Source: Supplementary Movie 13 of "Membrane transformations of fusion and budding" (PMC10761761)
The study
The authors review live super-resolution (STED) imaging of vesicle fusion and endocytosis, mostly in bovine adrenal chromaffin cells in primary culture, and discuss the forces and proteins that shape the membrane.

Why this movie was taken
It follows dynamin, a protein implicated in endocytosis, together with the plasma membrane. Green is PH-G, a fluorescent PH domain that binds PtdIns(4,5)P2 and labels the cytosol-facing leaflet of the plasma membrane. Red is dynamin 1-mTFP1. Three stacked panels: green on top, red in the middle, both superimposed at the bottom. Each is a vertical (XZ) section at the cell-bottom membrane, with a thin layer of bath and the coverslip below. Cells in this series are typically stimulated with a 1-s depolarization; this is not stated separately for this movie. Frame width about 1.7 µm (unit symbol partly lost in the description). 65 frames, played at 2 times real speed; no clock is printed and the frame interval is not given.

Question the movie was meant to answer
How does the membrane's shape change over time, and where is dynamin relative to it?

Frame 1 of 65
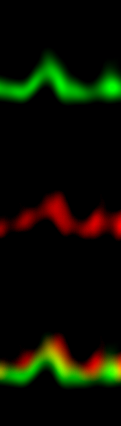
This is the bottom plasma membrane of a chromaffin cell in side view, with cytosol above and a thin bath layer and coverslip below. PH-G binds PtdIns(4,5)P2 in the cytosolic leaflet, so it traces the membrane's profile. Dynamin 1 is a GTPase recruited from the cytosol that also binds this lipid and, in the classical picture, assembles around a narrow neck and cuts it. Other work on these cells gives it a wider role: actin filaments and dynamin together pull flat membrane into a Λ-shaped dimple, then dynamin surrounds and constricts the Λ's wide base to make an Ω, and finally its pore to make a closed O (PMC9237132). The test here is whether dynamin arrives only at a finished neck or accompanies earlier shaping.

The membrane is already bent: PH-G rises continuously into the cytosol as an open-based Λ, roughly 0.35 µm high and 0.5–0.7 µm wide at its foot, with no neck or closed vesicle. Dynamin already lines this dimple, mostly along one flank and near the tip, slightly to the cytosolic side of PH-G, and further patches lie along the neighbouring membrane beside a second PH-G-rich spot. Dynamin is therefore present before any neck is visible. One frame cannot say whether the Λ is being pulled inward, is stable, or is a fused vesicle flattening out.

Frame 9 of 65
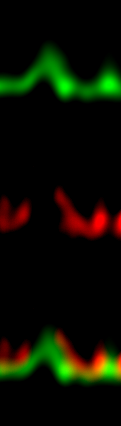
Dynamin 1 is rearranging on a dimple that keeps its basic shape. PH-G still traces an open-based Λ with no neck; its tip ends slightly higher, but by little more than it fluctuates along the way, so inward pulling is not yet established. Dynamin first gathers into a cap at the tip while thinning along the flank, then disperses and ends as a band down one flank and across its foot, leaving the tip largely bare. Dynamin beside the neighbouring PH-G-rich spot persists and ends brighter.

The Λ therefore outlasts the loss of dynamin from its tip, so a fixed coat there is not needed to hold this shape, at least briefly. Dynamin is probably exchanging with the cytosol or moving along the PtdIns(4,5)P2-containing membrane as small, reversible assemblies, though movement through the thin optical section could contribute. PH-G also brightens at the dynamin-bearing foot, which could mean more lipid or locally folded membrane. Nothing here shows constriction or scission.

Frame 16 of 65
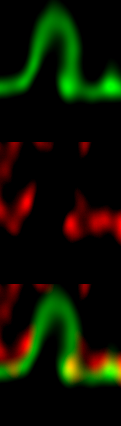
The plasma membrane is now clearly being drawn into the cytosol: PH-G shows the Λ growing in successive steps from about 0.4 to 1.0 µm high, some two and a half times its earlier height, while its foot widens only slightly. The flanks steepen and the apex broadens into a dome. This makes the earlier alternative, a fused vesicle flattening out, unlikely. A sustained inward force would explain such growth, with extra membrane presumably drawn in from the surroundings. In these cells actin filaments attach to the growing tip, and blocking either actin or dynamin reduces new Λ profiles (PMC9237132), so both probably contribute; actin is unlabelled here.

Dynamin 1 stays mainly low on the invagination. It extends along one flank, while on the opposite side it withdraws from the upper flank and ends concentrated at the PH-G-rich foot. The apex is bare through most of the rise, so a continuous dynamin coat at the tip, at least in this section, is not needed for elongation. Fainter dynamin strands also stand deeper in the cytosol beside the growing Λ, without visible contact with its tip; what they sit on is not labelled. Dynamin around the foot may help keep it from spreading, and the flank above that foot now tucks slightly inward, but the mouth remains wide, with no neck or scission.

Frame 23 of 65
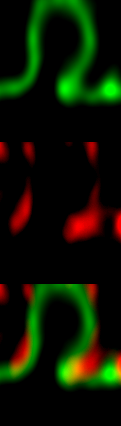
The invagination is converting from a Λ to an Ω, mainly because its body swells while its base changes little. PH-G shows the apex flattening and rising out of view, so height can no longer be measured. The lumen roughly doubles in width at mid-height, and the mouth is now narrower than the body. Most of the rounding comes from one flank, which bulges outward and curls back under to the PH-G-rich foot; the opposite flank mainly steepens. Continued inward pulling with added membrane, probably also spread sideways, would explain this better than tightening of the base alone.

Dynamin 1 stays on the cytosolic side of both lower flanks. Its separate patches beside the curling flank merge and fill the pocket beneath the overhang, while faint strands briefly reach up both sides toward patches at the shoulders. Dynamin is thus placed to help constrict the base, but this does not show that it causes the bending. The mouth, roughly 0.3–0.4 µm wide, remains open.

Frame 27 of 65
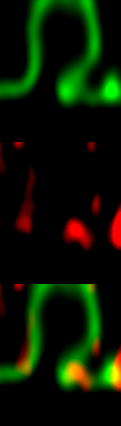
The Ω is being consolidated, with its body still enlarging slightly above a base that tightens little, if at all. PH-G shows the upper flanks spreading and the far shoulder filling out as the visible underside of the apex lifts. The flank that had only steepened now leans slightly inward toward its foot and meets the flat membrane at a sharper bend, so both sides are beginning to shape the base. Any narrowing of the mouth is only tens of nanometres, near the resolution limit, and the pore remains plainly open.

Dynamin 1 leaves much of the pocket beneath the overhang: the merged patch divides into a compact one overlapping the PH-G-rich foot and a small remnant on the flank above. On the opposite side it fades into a thin strip ending at the bend. Dynamin beside the neighbouring PH-G-rich spot strengthens. The earlier merging was thus transient, and dynamin probably keeps redistributing among membrane sites, though it persists at both edges of the mouth. Scission is not visible.

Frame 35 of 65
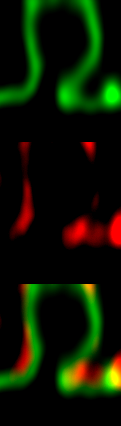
The Ω is becoming better defined as its body widens above a mouth that barely changes. PH-G shows the flank opposite the PH-G-rich foot bending into an S: its upper part spreads outward while its lower part stays put, leaving a shallow waist. On the other side, the curled flank and the flat membrane beneath it separate more clearly, opening the cytosolic pocket between them. The mouth remains about 0.25–0.3 µm wide, so continued spreading of the body explains the shape better than constriction.

Dynamin 1 repeatedly extends and withdraws. Along the curled flank it forms a strand joining the pocket to the shoulder, then loses the middle section, leaving a brighter shoulder patch. It also refills the pocket, with a dim bridge toward the neighbouring spot. Along the opposite flank it lengthens into a strip on the cytosolic side of the waist. Dynamin probably exchanges while persisting around the base, well placed to constrict it, but no scission is visible.

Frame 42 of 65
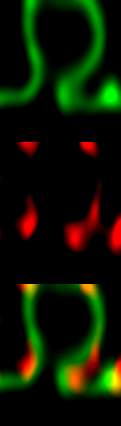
The Ω is rounding further, and its base now narrows measurably from both sides. PH-G shows the curled flank bulging outward and the upper shoulders curving inward over the lumen, while the opposite waist and the PH-G-rich foot edge toward each other. The gap shrinks by roughly 70–100 nm, from about 0.3 to 0.2 µm. This exceeds the roughly 60 nm resolution reported for such recordings (PMC9237132), so the narrowing is probably real and the pore is still clearly open. The faint PH-G haze in the mouth is probably blur from the converging walls, so it does not show closure.

Dynamin 1 condenses around this base. Along the waist its long strip breaks from the shoulder and shortens into a brighter, compact patch on the cytosolic side of the bend. Opposite, the pocket patch briefly strengthens and then contracts toward the foot as the bridge to the neighbouring spot fades; a strand then grows up the curled flank. Dynamin facing both sides of a narrowing mouth fits a role in constriction better than before. In these cells dynamin inhibition, but not actin disruption, reduces conversion of Λ to Ω (PMC9237132), so actin is a less likely cause of the narrowing than of the earlier pulling. The body still widens a little. Scission is not visible.

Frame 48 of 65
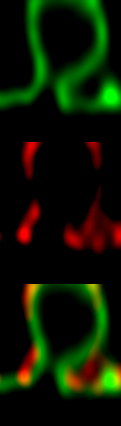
The base is now closing into a narrow pore, and this time the narrowing is not explained by the body spreading. PH-G shows the body keeping roughly the same width while the waist moves inward to almost meet the PH-G-rich foot, so the lumen tapers downward into a teardrop. Most of the change comes in one quick step midway, when the gap falls from about 0.2 to 0.1 µm; it then holds there. A dip in PH-G still separates the two walls, so the pore is probably open, though close to the resolution limit. Below it the membrane flares outward, and the adjoining flat membrane kinks, as if drawn toward the neck.

Dynamin 1 flanks this neck throughout but keeps remodelling. Along the waist it becomes a slanted rod against the narrowing wall. Opposite, it weakens, splits across the pocket and then regrows a strand up the curled flank, while the shoulder patches extend downward. The space between the facing dynamin edges is now about 0.4 µm, against about 0.5 µm when the Ω first formed, so dynamin has moved in with the walls. This fits dynamin-assisted constriction, although dynamin bound to moving walls would be carried inward in any case. Clathrin, unlabelled here, also constricts such pores in these cells (PMC11166961). Scission is not shown.

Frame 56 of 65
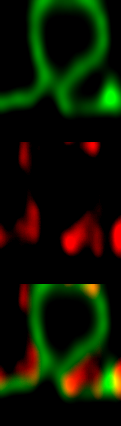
The two sides of the neck have now met, turning the Ω into a teardrop whose lumen looks sealed at its base. PH-G shows that this is not a steady convergence: the gap first hovers near 0.1 µm and briefly widens again to about 0.15 µm, then the walls close over two or three frames and a continuous bridge, about two-thirds as bright as a single wall, crosses the former gap. The pore can therefore relax before it commits. The body keeps its width, so this is constriction at the base. Below the junction, the walls still diverge into the flat membrane, so the compartment remains attached. A pore narrower than the resolution could persist, and without a bath tracer closure is not proven.

Dynamin 1 flanks the neck on its cytosolic side as the walls meet, but unevenly. Along the waist it condenses into a bright patch; opposite, the diffuse pocket patch concentrates and brightens at the foot. Total dynamin at the base rises by about half and peaks just as the walls meet, while the gap between its facing edges falls to about 0.3 µm. The waist patch then dims and spreads toward the flat membrane. This timing and position support a constricting role, probably through exchanging assemblies, though any ring around the neck is unresolved. Detachment is not visible.

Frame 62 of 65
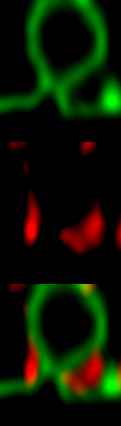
The closed-looking neck is being maintained and slightly lengthened, but not cut. PH-G shows the two walls staying fused into one bridge of nearly constant brightness for the whole interval, so the seal is not a momentary flicker. Just below the junction the two legs draw some 50 nm closer, about the limit of resolution, which suggests that the zone of contact extends toward the flat membrane. The lumen above becomes rounder as the upper shoulders curve inward. The legs still splay into the plasma membrane, so the compartment is still tethered, and a pore too narrow to resolve remains possible: in these cells, pores too small to see can still admit a bath dye (PMC9237132).

Dynamin 1 keeps remodelling around this neck, and unequally. On the waist side it condenses from a dim, spread patch into a bright rod, sends a thin strand up to the shoulder, then loses the strand's middle while the rod persists. Opposite, the bright patch at the foot fades and dynamin shifts back through the pocket toward the curled flank. The neck thus survives weakening of dynamin on one side, so constant, symmetric dynamin density is not required to hold it. Dynamin probably keeps exchanging here, though it could also be moving through the optical section.

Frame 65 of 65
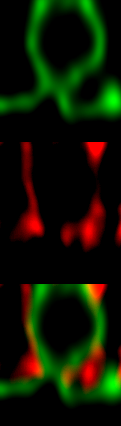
The movie ends with the invagination still tethered. PH-G keeps both walls joined at the neck, and below it they still splay into the plasma membrane. The neck therefore looks closed but is not cut, and a sub-resolution pore remains possible. The body becomes less round: its upper walls straighten and the apex dims and lifts slightly, perhaps from continued pulling or a shift in the optical section.

Dynamin 1 spreads beyond the neck. On the waist side, a continuous strand links the rod to the shoulder while the rod's base moves against the neck and fans over the flat membrane. Opposite, the pocket patch fills, hollows out and separates into a small patch at the foot and a larger one on the curled flank, with a thin strand reaching toward a brightening shoulder.

Dynamin thus accompanied the membrane from open Λ to closed-looking neck as a shifting population. That fits a role beyond final scission, but association alone does not prove it did the constricting.

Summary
A chromaffin cell internalizes plasma membrane by pulling flat membrane inward, rounding it and narrowing its base. PH-G follows the cytosolic leaflet through these steps. Times are given as frames because the interval is unknown.

At frame 1 the membrane was already an open Λ about 0.35 µm high. It changed little until about frame 9, then rose to about 1 µm by frame 16, and by frame 23 its body had swollen into an Ω, with one flank curling under. From frames 23 to 35 the shape changed mainly by body expansion, with the mouth near 0.3 µm. The base then narrowed from both sides in steps: to about 0.2 µm by frame 42 and 0.1 µm by frame 46, followed by a pause with a brief widening, and the walls met at frames 54–55. They stayed joined to frame 65 with the compartment still tethered.

Dynamin 1 was on the cytosolic side throughout. It moved from the Λ's flank and tip to both sides of the base, and its patches kept merging, splitting and extending. In other experiments on these cells, actin and dynamin both contribute to the inward pull, while base and pore constriction depend on dynamin and are not reduced by actin drugs (PMC9237132). Actin was not labelled here.

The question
The movie answers partly. The shape change is clear: open Λ (frame 1), taller Λ (16), open Ω (23–35), narrowing neck (42–53) and closed-looking teardrop (55–65). The apex leaves view by about frame 23, so final height is unknown. Closure is uncertain because a sub-resolution pore could persist, and scission is not shown.

Dynamin's location is also clear at this resolution. It lies along the dimple before any neck exists (frame 1), beside both lower flanks of the Ω (23–35), and on both sides of the closing neck (42–55), with further patches at the shoulders. Its facing edges draw in from about 0.5 µm apart (frame 23) to about 0.3 µm (frames 52–55) as the mouth closes, and dynamin at the base peaks at frame 54, just as the walls meet. The movie's legend calls this dynamin in the act of constricting, and the same parallel approach was seen in 9 of 9 Λ-to-Ω events elsewhere (PMC9237132). Here the two distances share a trend but not their frame-to-frame changes, and dynamin bound to moving walls would move in anyway. The case for constriction therefore rests on inhibitor and mutant experiments, not on this movie alone.

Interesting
1. The PH-G-rich foot dims by about half between frames 23 and 56, while the flat membrane and body wall lose only some 10–20%, so bleaching alone does not explain it. The neighbouring spot is too bright on the display to serve as a reference. Folded membrane may be unfolding as the pocket opens, or PtdIns(4,5)P2 may be converted: in these cells depolarization turns it into PI4P, which promotes dynamin-driven pore closure (PMC12526769). I am fairly sure of the dimming, but not its cause. A general membrane dye and a PI4P probe beside PH-G, or synaptojanin knockdown, could separate these.

2. Dynamin forms patches and strands on the broad shoulders, far from the neck (frames 23, 35, 65). It might act there with actin, since dynamin has been proposed to bundle actin at the growing tip (PMC9237132), or mark other nearby membrane. Confidence is low to moderate, since the section crops the apex. Three-dimensional STED with labelled actin, and dynamin mutants defective in actin binding, would test this.

3. The neck hovers near 0.1 µm from frames 46 to 53, reopens slightly, then closes within two or three frames and stays closed-looking to frame 65 without visible cutting. Narrowing, closure and detachment may be separate steps, or scission may simply come later. Clathrin at the pore could also contribute (PMC11166961). Confidence is moderate. A bath dye that bleaches once trapped would report closure, and longer recording with dynamin or clathrin inhibition would test the steps.

